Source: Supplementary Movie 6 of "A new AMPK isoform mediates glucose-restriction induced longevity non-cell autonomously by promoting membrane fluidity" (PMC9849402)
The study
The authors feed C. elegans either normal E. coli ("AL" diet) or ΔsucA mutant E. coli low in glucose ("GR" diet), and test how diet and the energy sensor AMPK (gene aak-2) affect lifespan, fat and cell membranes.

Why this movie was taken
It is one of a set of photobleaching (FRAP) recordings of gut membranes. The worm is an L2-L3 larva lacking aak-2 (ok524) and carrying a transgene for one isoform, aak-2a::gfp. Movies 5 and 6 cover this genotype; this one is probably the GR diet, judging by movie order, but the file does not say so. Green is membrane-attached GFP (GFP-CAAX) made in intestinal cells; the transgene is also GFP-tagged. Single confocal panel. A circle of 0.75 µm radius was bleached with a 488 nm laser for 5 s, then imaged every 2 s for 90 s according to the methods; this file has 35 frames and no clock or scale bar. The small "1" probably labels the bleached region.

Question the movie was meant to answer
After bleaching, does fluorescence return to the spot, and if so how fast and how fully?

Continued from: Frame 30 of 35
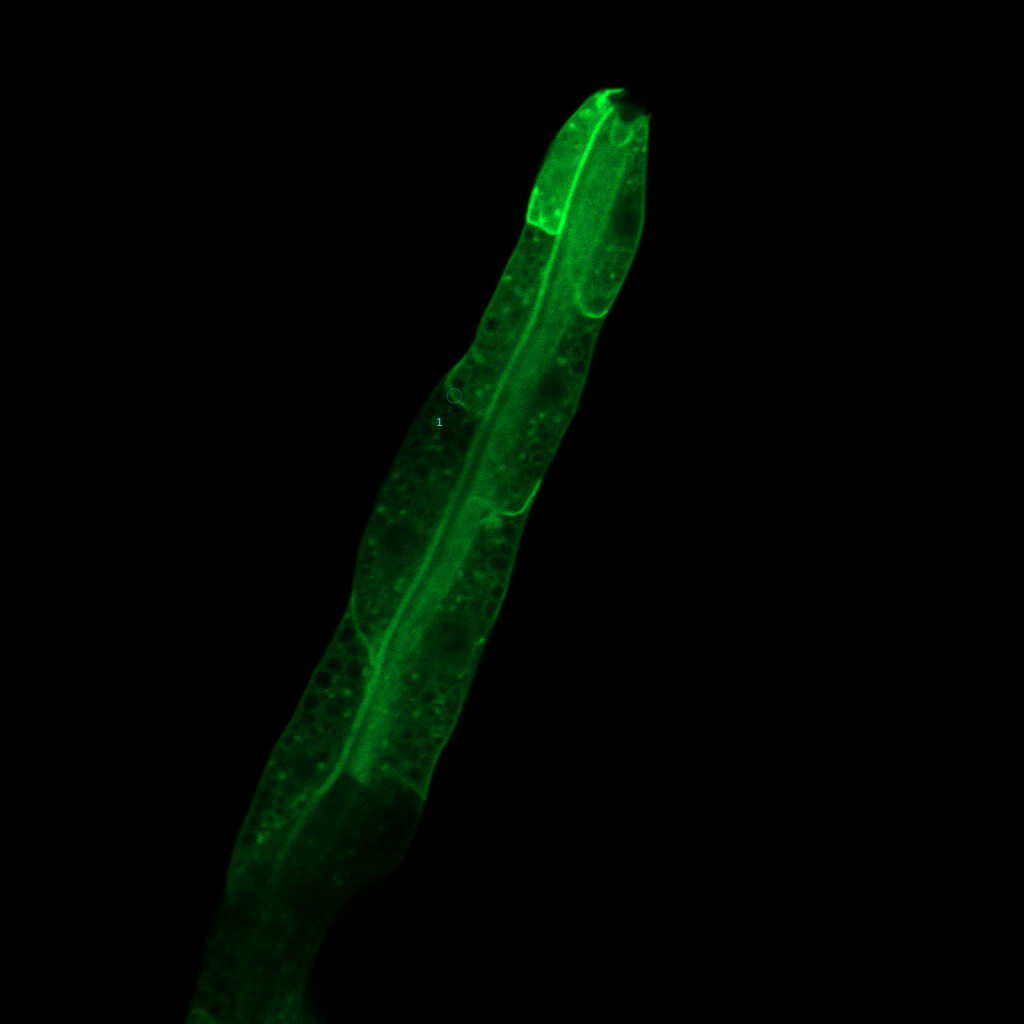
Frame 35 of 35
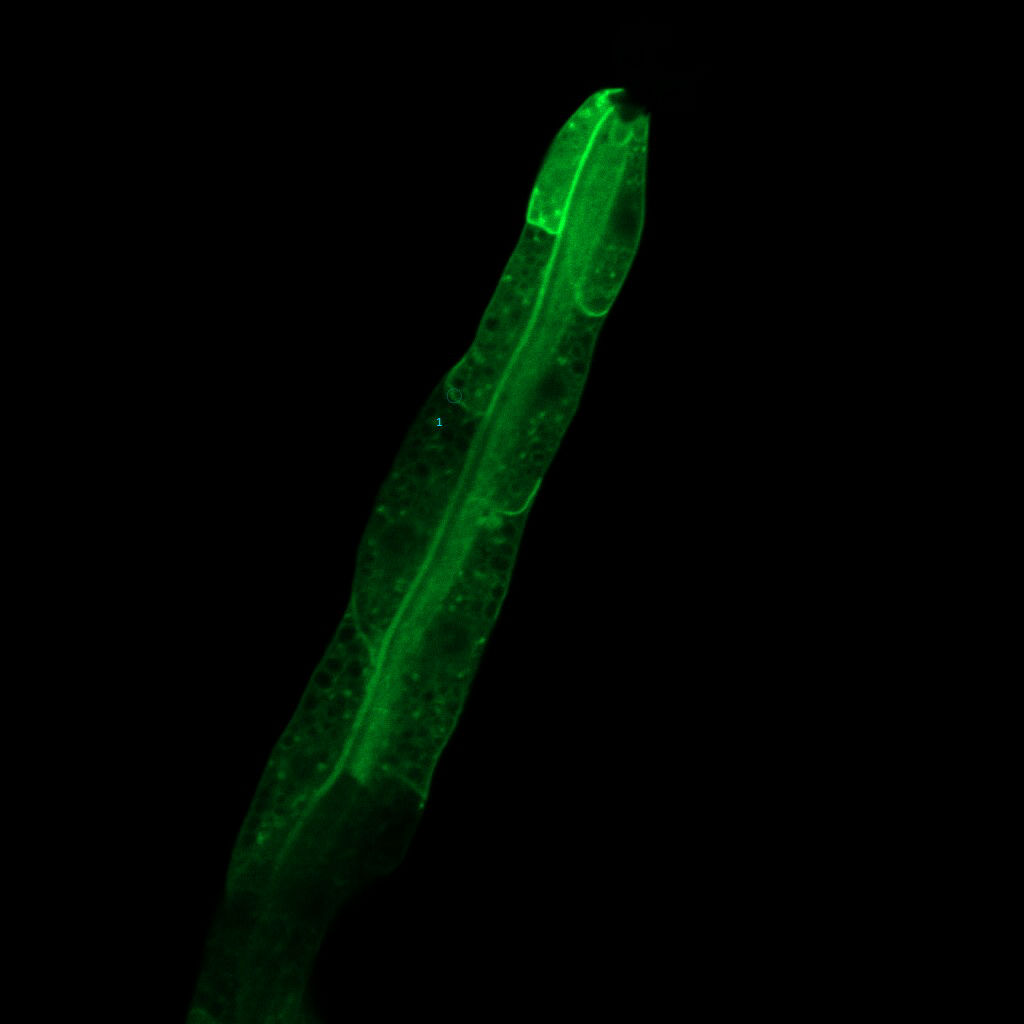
The brighter cell's lateral membrane ends the recording at its plateau. About 60 s after the bleach by the nominal timing, GFP-CAAX in the circle has gained nothing beyond flicker. The stretch near the apical end still meets the apical border at almost unchanged strength, which supports small contrast changes over lost marker.

So fluorescence does return, mostly within 20 s, but only partly: the circle regains a little under half of its loss, with a half-time of about 8 s toward that plateau. The prompt return along the whole contact shows that much of the anchored marker is mobile. The remaining shortfall cannot be assigned to an immobile fraction alone, because the bleach also drained the surrounding membrane and cytoplasm, and the contact outside the circle also stops near half. The neighbour's side has recovered by a similar proportion, only more slowly. Whether diet or AAK-2a alters membrane fluidity needs normalised recovery curves from many worms, compared with the other diet and with aak-2 mutants lacking the transgene.

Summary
Each cell of the *C. elegans* gut is enclosed by apical, lateral and basal membranes, which GFP-CAAX marks through a lipid anchor in the cytosolic leaflet. Before the bleach (frames 1 to 4), the targeted lateral contact was bright and continuous. By frame 5, the laser had destroyed GFP along almost the whole contact and dimmed the adjoining basal membrane and both cells' cytoplasm, while the tissue kept its shape.

Using the nominal 2 s per frame and counting from frame 5, the brighter cell began refilling its side at once. The basal corner, the circle and the stretch toward the apical end rose together, with no front resolved, and the contact was continuous again by 20 s (frame 15). Signal in the circle changed little from 40 to 60 s (frames 25 to 35) and stayed near half of baseline, as did the rest of the contact and the basal membrane beside it. The cytoplasm refilled alongside the membrane, so lateral diffusion and cytosolic exchange may both contribute. The neighbour refilled more slowly, to a similar proportion of its lower starting level.

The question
Largely answered for this one worm. Fluorescence does return: the circle falls to about 8% of baseline at frame 5, regains a little over a quarter of its loss by frame 10, two fifths by frame 15, and then stays at about 47%. The half-time toward that plateau is about 8 s if frames are 2 s apart. Much of the marker is therefore mobile, but recovery is incomplete by about 60 s.

These values are not corrected for the wide bleach, the two apposed membranes or small focus changes, so 47% is not a clean mobile fraction. Another recording of the same genotype (Movie 5) also levels off at a little under half, again after a bleach much wider than the circle. In an earlier study, an example worm with intestinal GFP-CAAX recovered fully within 30 s (PMC4833288), but bleach dose and data treatment may differ. Some distant contacts dim by about a quarter by frame 35 while cytoplasm in other cells brightens, which fits focus drift better than imaging loss. One worm, with its diet unstated, cannot show an effect of diet or AAK-2a.

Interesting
First, cytoplasm in both bleached cells refills close to the contact, while cytoplasm farther inside them dims slightly over the first 10 s. Mobile GFP may be spreading into the bleached zone from within each cell. The refilling is clear; the draining is low confidence, because some unbleached areas across the lumen fade by similar amounts. Measuring profiles along each cell, corrected against unbleached cells in a z-stack, would test it.

Second, round dark spaces in the cytoplasm become clearer after the bleach, including one beside the basal corner. They could be lipid droplets or other organelles that exclude GFP. Similar spaces also sharpen in unbleached cells, so a focus shift probably helped reveal them. Confidence is low. A lipid-droplet marker and z-stacks would tell.

Third, one cell near the end of the gut is much brighter than the others throughout. Mosaic inheritance of an extrachromosomal transgene, or uneven promoter activity, could explain this. Gut cells also differ in brightness in Movies 1 and 5, so such variation is not peculiar to this worm; its cause is uncertain. Comparing integrated strains and separately coloured tags would test it, and show whether AAK-2a dose affects recovery.

